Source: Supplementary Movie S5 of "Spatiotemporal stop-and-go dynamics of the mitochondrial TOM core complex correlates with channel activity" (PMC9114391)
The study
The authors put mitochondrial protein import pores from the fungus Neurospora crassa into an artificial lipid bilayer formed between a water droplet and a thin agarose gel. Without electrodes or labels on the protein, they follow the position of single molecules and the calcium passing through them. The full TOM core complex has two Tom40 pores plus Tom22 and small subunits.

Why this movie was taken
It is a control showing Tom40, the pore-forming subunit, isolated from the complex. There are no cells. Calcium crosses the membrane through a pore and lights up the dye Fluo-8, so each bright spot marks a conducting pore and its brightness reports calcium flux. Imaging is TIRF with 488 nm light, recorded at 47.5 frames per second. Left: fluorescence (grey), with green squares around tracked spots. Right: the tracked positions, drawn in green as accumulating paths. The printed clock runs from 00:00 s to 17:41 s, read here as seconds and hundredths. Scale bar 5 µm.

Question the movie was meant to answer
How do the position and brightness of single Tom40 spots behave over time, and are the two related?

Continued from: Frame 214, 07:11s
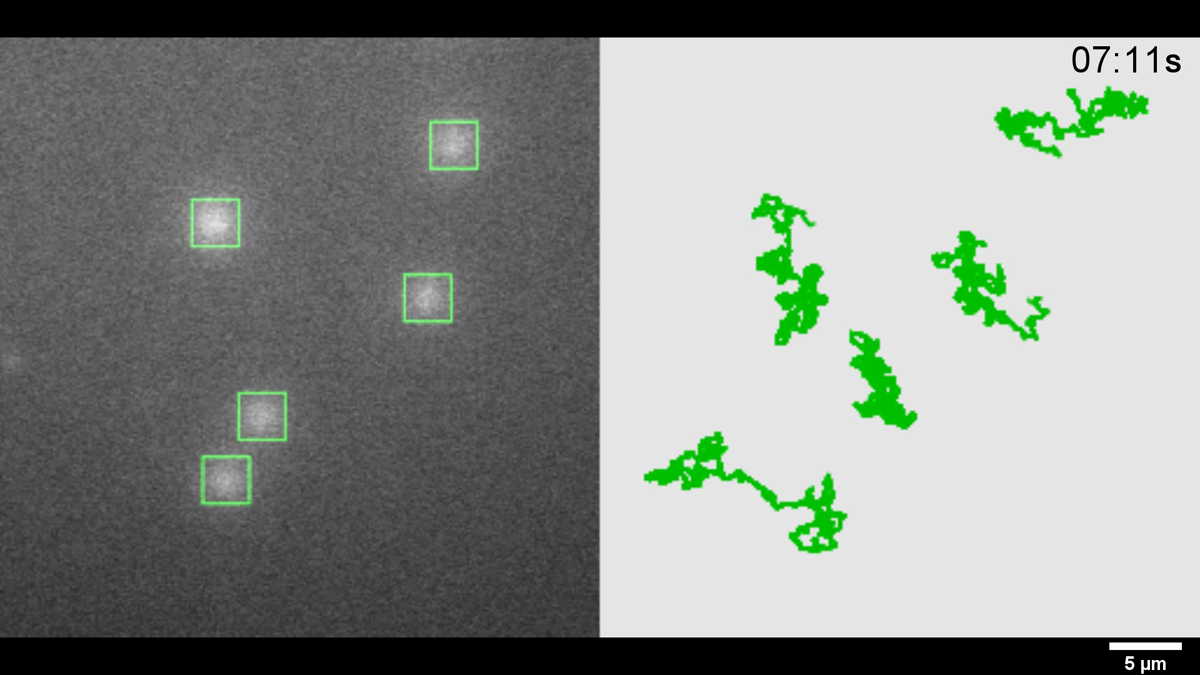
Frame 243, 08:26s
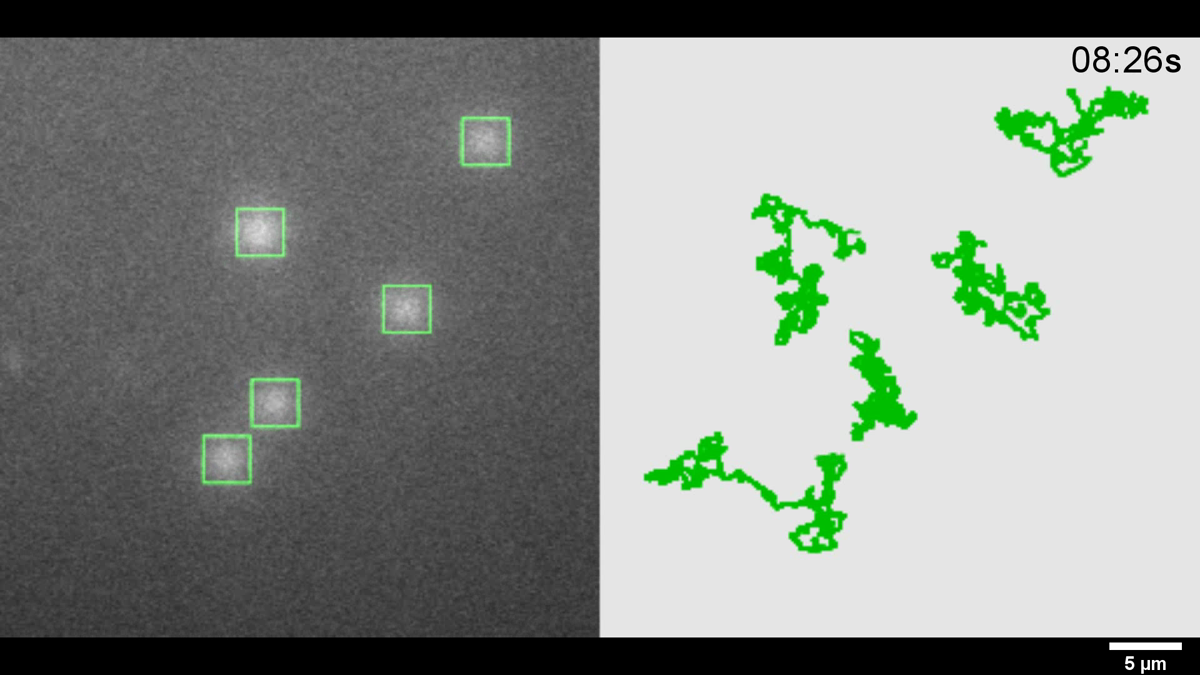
The Tom40 barrels keep diffusing while open, and the lower-left and lower central ones pass through another close encounter without binding. They narrow from about 5 to between 3 and 4 µm, touch roughly 3 µm or slightly less, and end about 5 µm apart. Both keep their boxes and stay visible, so neither has closed. The upper-right pair lost tracking at a similar separation, so plume overlap alone does not decide when the software fails, and a lost or kept box says little about whether a pore is open.

The brightest pore advances about 3.2 µm net, yet it doubles back by well over 1 µm on the way, as thermal motion predicts and a steady push would not. Its calcium signal only flickers and keeps its rank. The upper-right pore loops back before ending 2.2 µm away, and the right central one shifts 1.7 µm, neither with a brightness step. Over 1.25 s, the five shifts give roughly 1 µm²/s. The faint edge signal remains almost fixed and may not be a Tom40 pore at all.

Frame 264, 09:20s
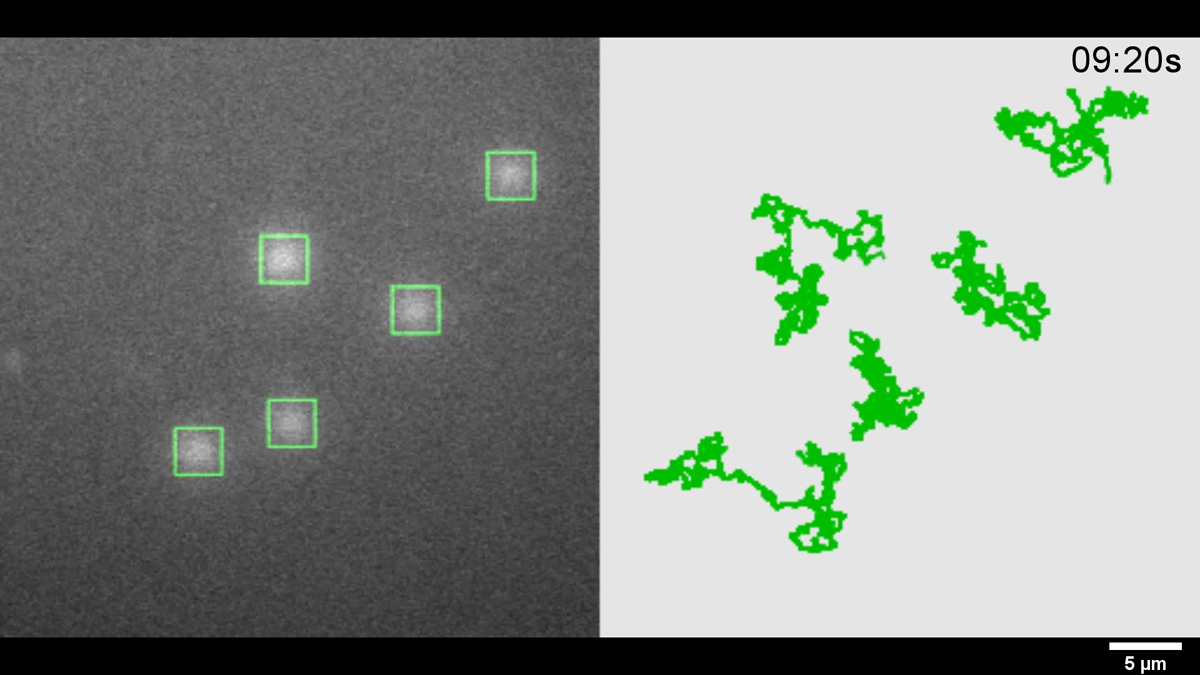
The Tom40 barrels go on diffusing with their channels open, and the lower-left and lower central ones part again without binding. They widen from about 5 to nearly 9 µm, narrow to 5.5 µm and end near 7 µm apart.

The lower central pore wanders about 3 µm, then covers most of that distance back in under a fifth of the interval, a long step for free diffusion but not an impossible one. Its calcium signal, among the dimmest, shows no clear step during this dash. The right central pore similarly strays about 2.6 µm yet ends only 0.6 µm from its start, another chance return rather than anchoring.

The upper-right, brightest and lower central pores end 1.8–3.0 µm away in nearly the same direction, which could suggest flow. However, their individual steps are out of phase and the lower-left pore heads about 2 µm elsewhere, so coincidence is likelier. Diffusion remains roughly 1–2 µm²/s, with no visible link between motion and flux.

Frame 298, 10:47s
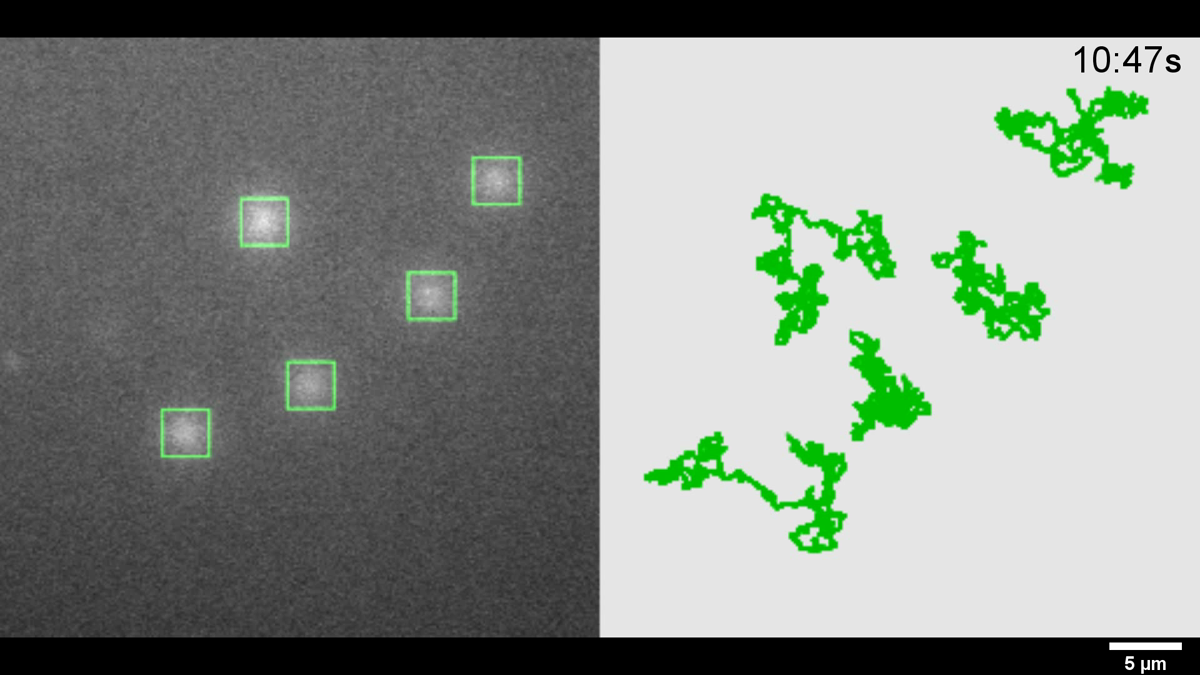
The Tom40 barrels are still diffusing with their channels open, and the lower central pore again shows a dash without any visible change in flux. It first wanders about 3 µm toward the right central pore, narrowing their gap from about 12 to 6.7 µm, then jumps roughly 3 µm toward the lower-left one, closing to 5.6 µm. It next turns away from both lines of approach and ends 2.9 µm from its start. Its calcium signal only flickers, and neither approach leads to pairing.

The brightest pore drops slightly, reverses and travels nearly 4 µm, keeping its rank. The right central pore strays about 2.5 µm, then turns back past its start.

Four of the five end displaced toward the same side, hinting at slight drift. But the right and lower central pores move in opposite directions during the dash, so a flow carrying all of them cannot dominate. Net shifts of 1.0–3.0 µm over about 1.5 s give roughly 1 µm²/s. The very faint glow to the left of the pores also wanders nearly 3 µm without brightening, so low flux does not go with arrest. The faint edge signal stays nearly fixed.

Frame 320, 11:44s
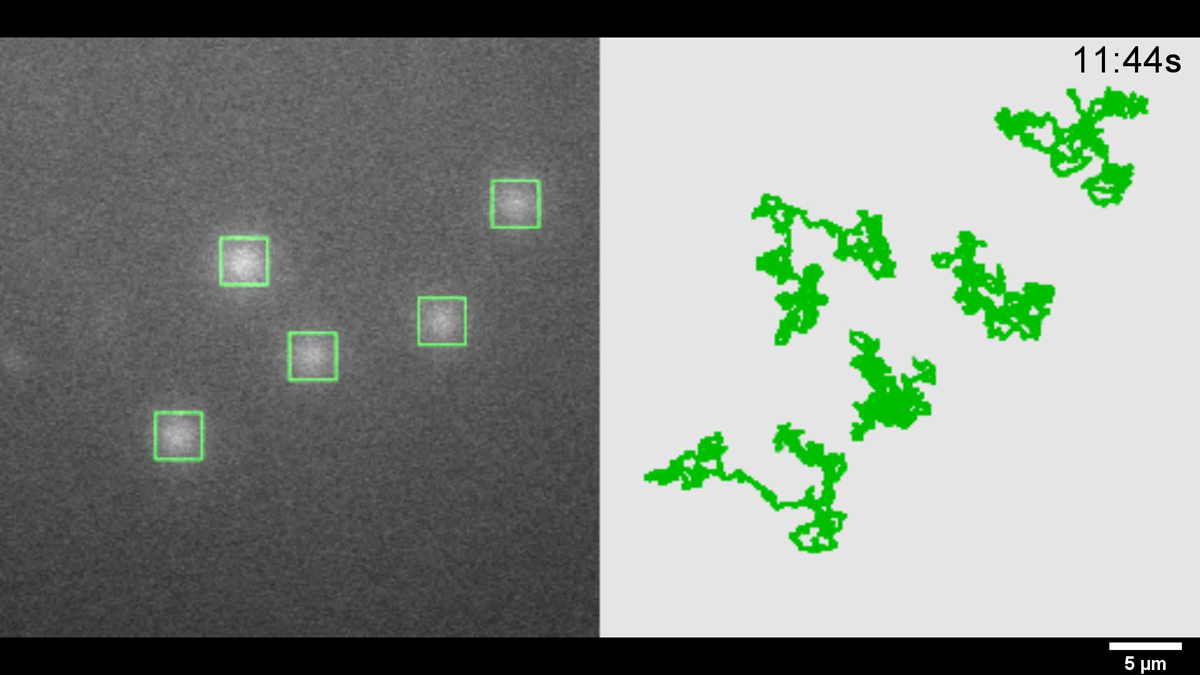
The Tom40 barrels go on diffusing without being held or closing, and the slight drift suggested last time loses support. The lower central pore ends about 2 µm from its start in nearly the opposite direction to the right central pore, while the brightest and upper-right pores separate sideways. Independent thermal steps explain this better than a current sweeping the whole bilayer.

The lower-left pore ends only 0.6 µm from its start, but it strays over 1 µm and comes back, so again it is not anchored. The upper-right pore closes a small loop before ending 2 µm away. The brightest pore shifts farthest, about 3 µm, narrowing its gap to the lower central pore from about 12 to 8 µm, still too far for contact. Its calcium signal keeps its rank, and neither it nor the lower-left pore shows a lasting step, so flux remains unlinked to displacement. The five shifts again give roughly 1–2 µm²/s.

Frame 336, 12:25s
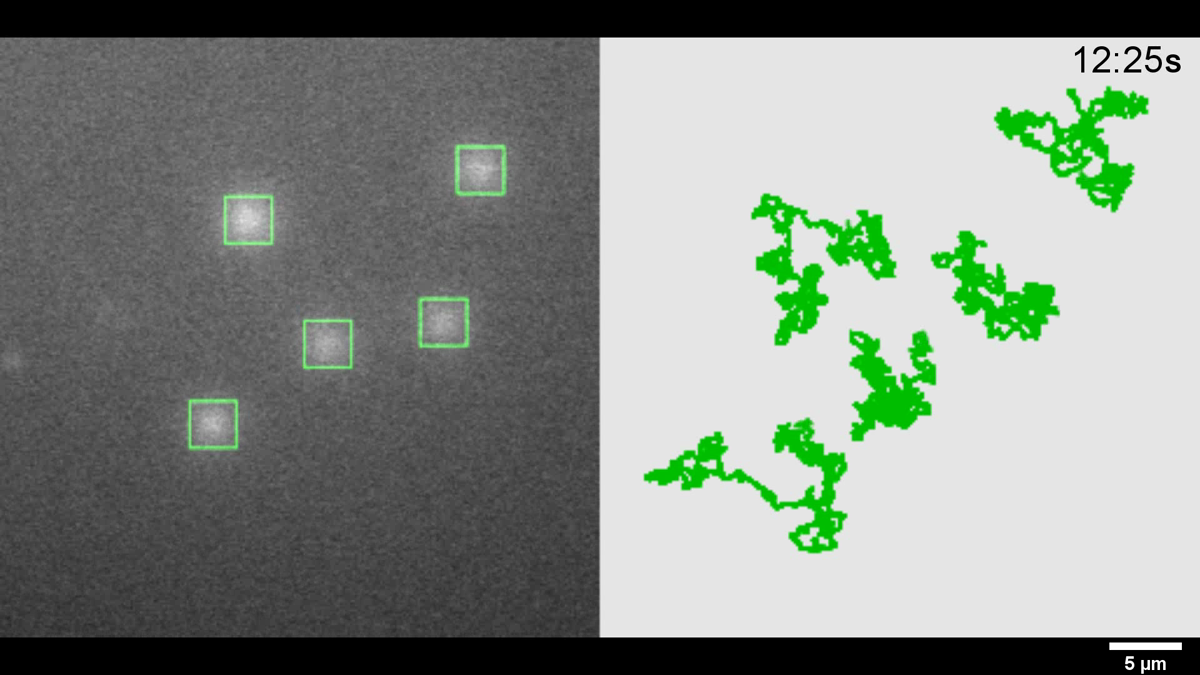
The Tom40 barrels keep conducting as they diffuse, and the right central pore gives another clean case of returning without being held. It ends within about 0.2 µm of its start, yet it strays a little over 1 µm and comes back, and its calcium signal only flickers. Over the same time the upper-right pore shifts about 3.4 µm, mostly in the second half after a quiet start. Its brightness does not step when its pace changes, so displacement and flux again look unlinked.

The brightest pore moves about 3 µm, the lower-left 2.6 µm and the lower central 1.4 µm. Four pores share some displacement toward the same side, but the right central one returns and the upper-right and lower-left also move in opposing sideways directions, so a common flow remains unlikely to dominate. No tracked pores come close enough to test binding.

Over about 0.7 s, the shifts give roughly 2 µm²/s, within the earlier scatter. The faint edge signal remains fixed.

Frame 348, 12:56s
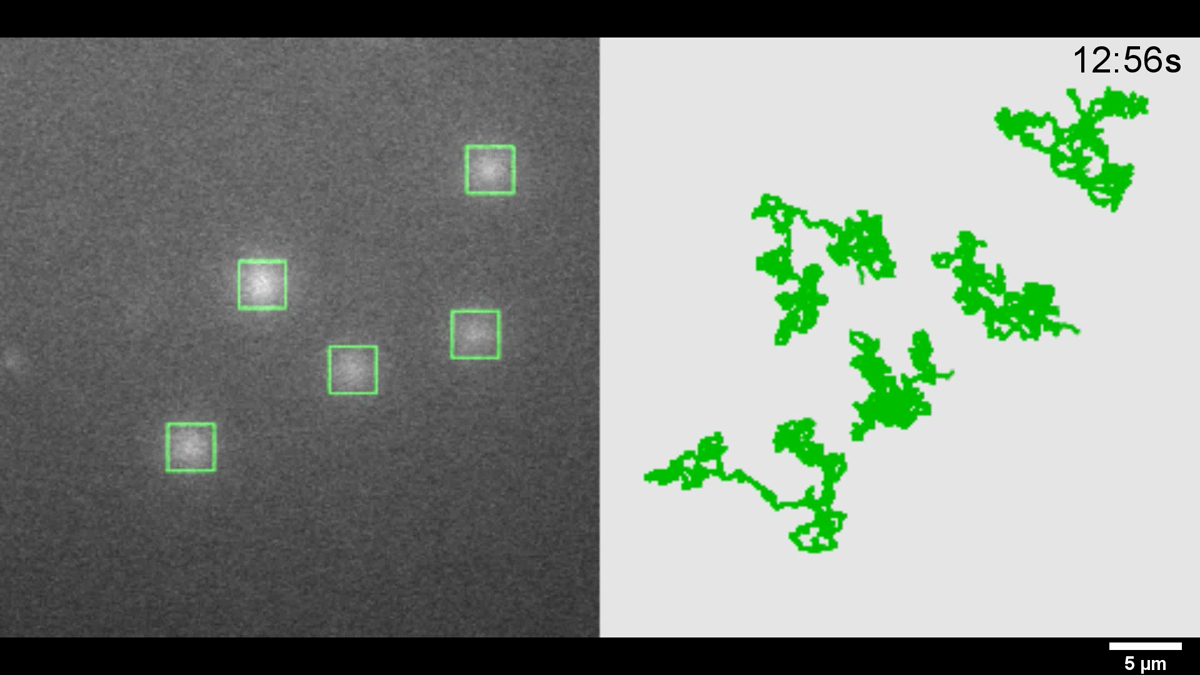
The Tom40 barrels stay open while their thermal walks diverge sharply. The brightest pore travels about 4.6 µm, mostly one way, recrossing membrane it had already explored, while the upper-right pore drifts nearly 1 µm aside, returns and ends only 0.7 µm away. The other three shift 2.2–2.5 µm, with the lower-left one departing on its own heading, so no single current explains all five.

The brightest pore keeps its rank throughout its run, so flux again looks unlinked to displacement. Its mobility does not rule out two barrels moving together, because in fluid membranes diffusion generally depends only weakly on the width of the embedded protein. The right and lower central pores look slightly dimmer by the end, but without a clear step that would mark closure.

Over about 0.5 s the shifts give roughly 4 µm²/s, inflated by one long run; the other four alone give about 2. The very faint wandering glow moves more than 2 µm, whereas the edge signal stays fixed.

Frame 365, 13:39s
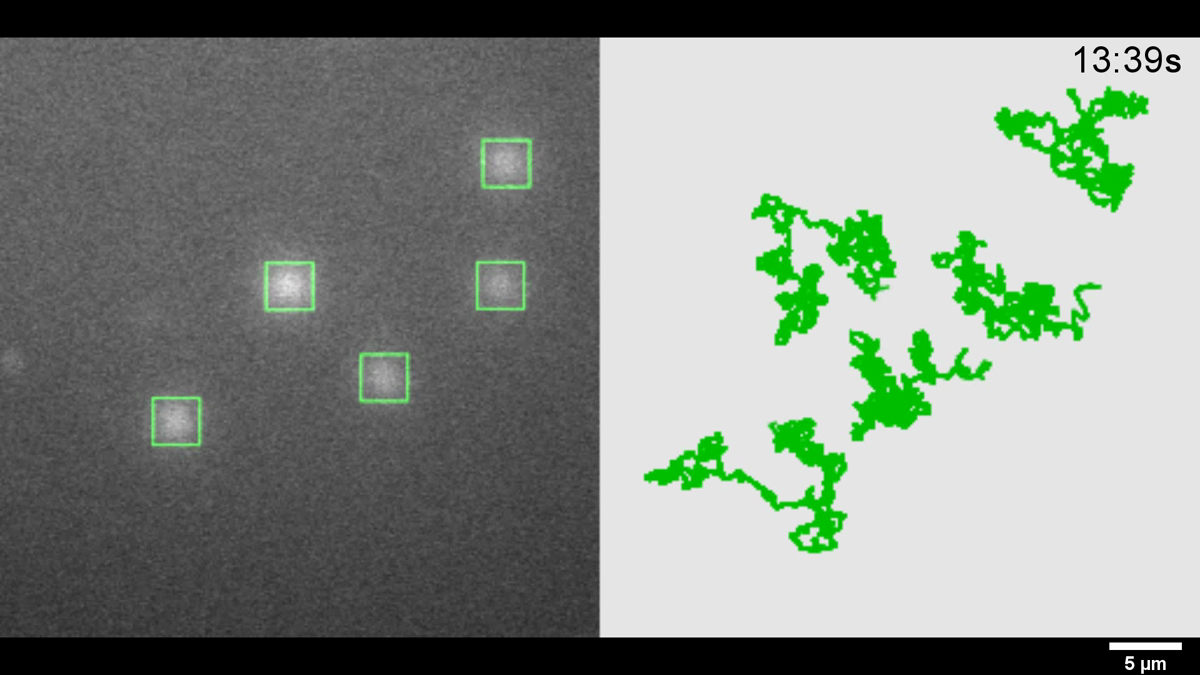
The Tom40 barrels go on diffusing while they conduct, and the right central pore makes this interval's longest move. It ends about 3.8 µm away, in membrane it had not visited, with over a third of that distance covered in one brief step midway. Its calcium signal, already dim, is hardly changed by the end, and no abrupt drop accompanies the dash, so there is no sign that fast movement closes the channel.

The lower central pore dashes after it, and the brightest makes its quickest shift last, keeping its rank. The lower-left pore ends about 2 µm off toward the opposite side. Such out-of-phase steps suit independent thermal motion better than a common flow. The right central and upper-right pores narrow from about 11 to 8 µm, too far apart to test binding.

Over about 0.7 s, the five shifts of 1.2–3.8 µm give roughly 2 µm²/s, within the earlier scatter. The faint edge signal stays fixed.

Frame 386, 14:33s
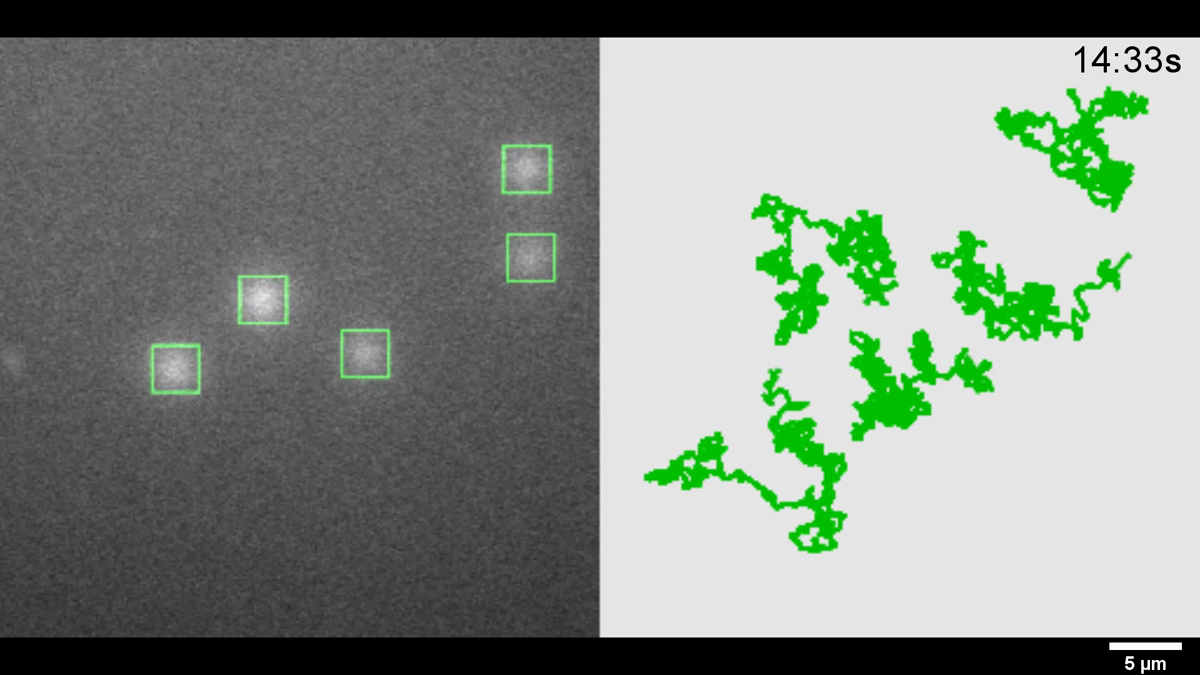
The Tom40 barrels stay open and diffuse independently. The lower-left pore moves farthest, ending about 3.7 µm away in new membrane, but by a zigzag. It first veers about 2 µm sideways toward the lower central pore, cancels that, then climbs. Thermal steps produce such a path more readily than a steady push. It brightens by about a tenth along the way, smoothly, which better illumination there probably explains.

The right central pore stays within about 2 µm of its start for most of the interval, then moves about 2 µm in a brief late run. Its calcium signal stays dim but shows no step as the pace changes, and it does not fade further.

The brightest pore keeps its rank while shifting about 2 µm. It and the upper-right pore drift the opposite way from the three others along one axis, against a common flow. The brightest and lower-left pores narrow from about 12 to 8 µm, still too far apart to test binding. Over 0.9 s, the shifts give roughly 2 µm²/s. The faint edge signal stays fixed.

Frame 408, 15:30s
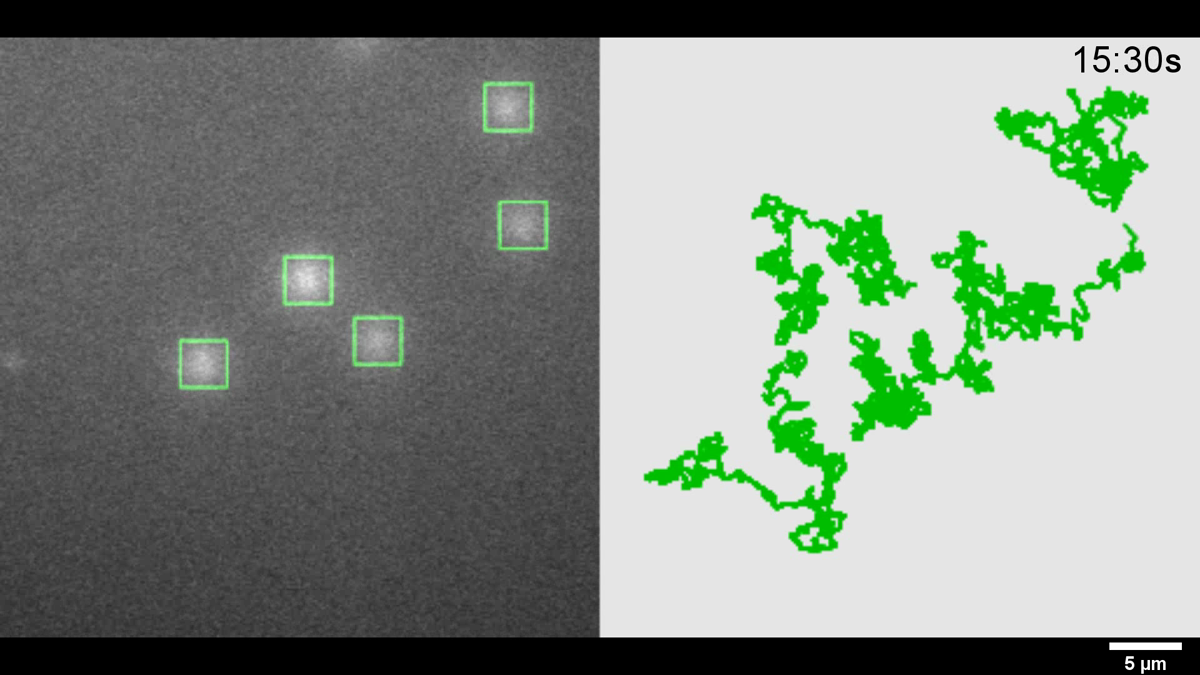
The Tom40 barrels stay open through another change of pace. The upper-right pore dithers within about 1 µm of its start for half the interval, then runs about 4–5 µm, while the right central pore lingers and makes a 2–3 µm dash only at the end. Neither shows a brightness step, so fast and slow phases within one molecule again carry similar calcium flux.

All five pores end displaced toward the same side, and the two right-hand ones run together late, so a small or local flow is possible. But that component ranges from about 0.3 to 4.3 µm, too uneven for a uniform current.

The brightest pore shifts 3.4 µm and keeps its rank. It and the lower central one narrow from 8 to about 5 µm, then part without pairing. A faint glow appears at the upper edge, perhaps a mobile pore entering, though channel opening cannot be excluded. Over about 0.95 s, the shifts give roughly 2 µm²/s. The older edge signal stays fixed.

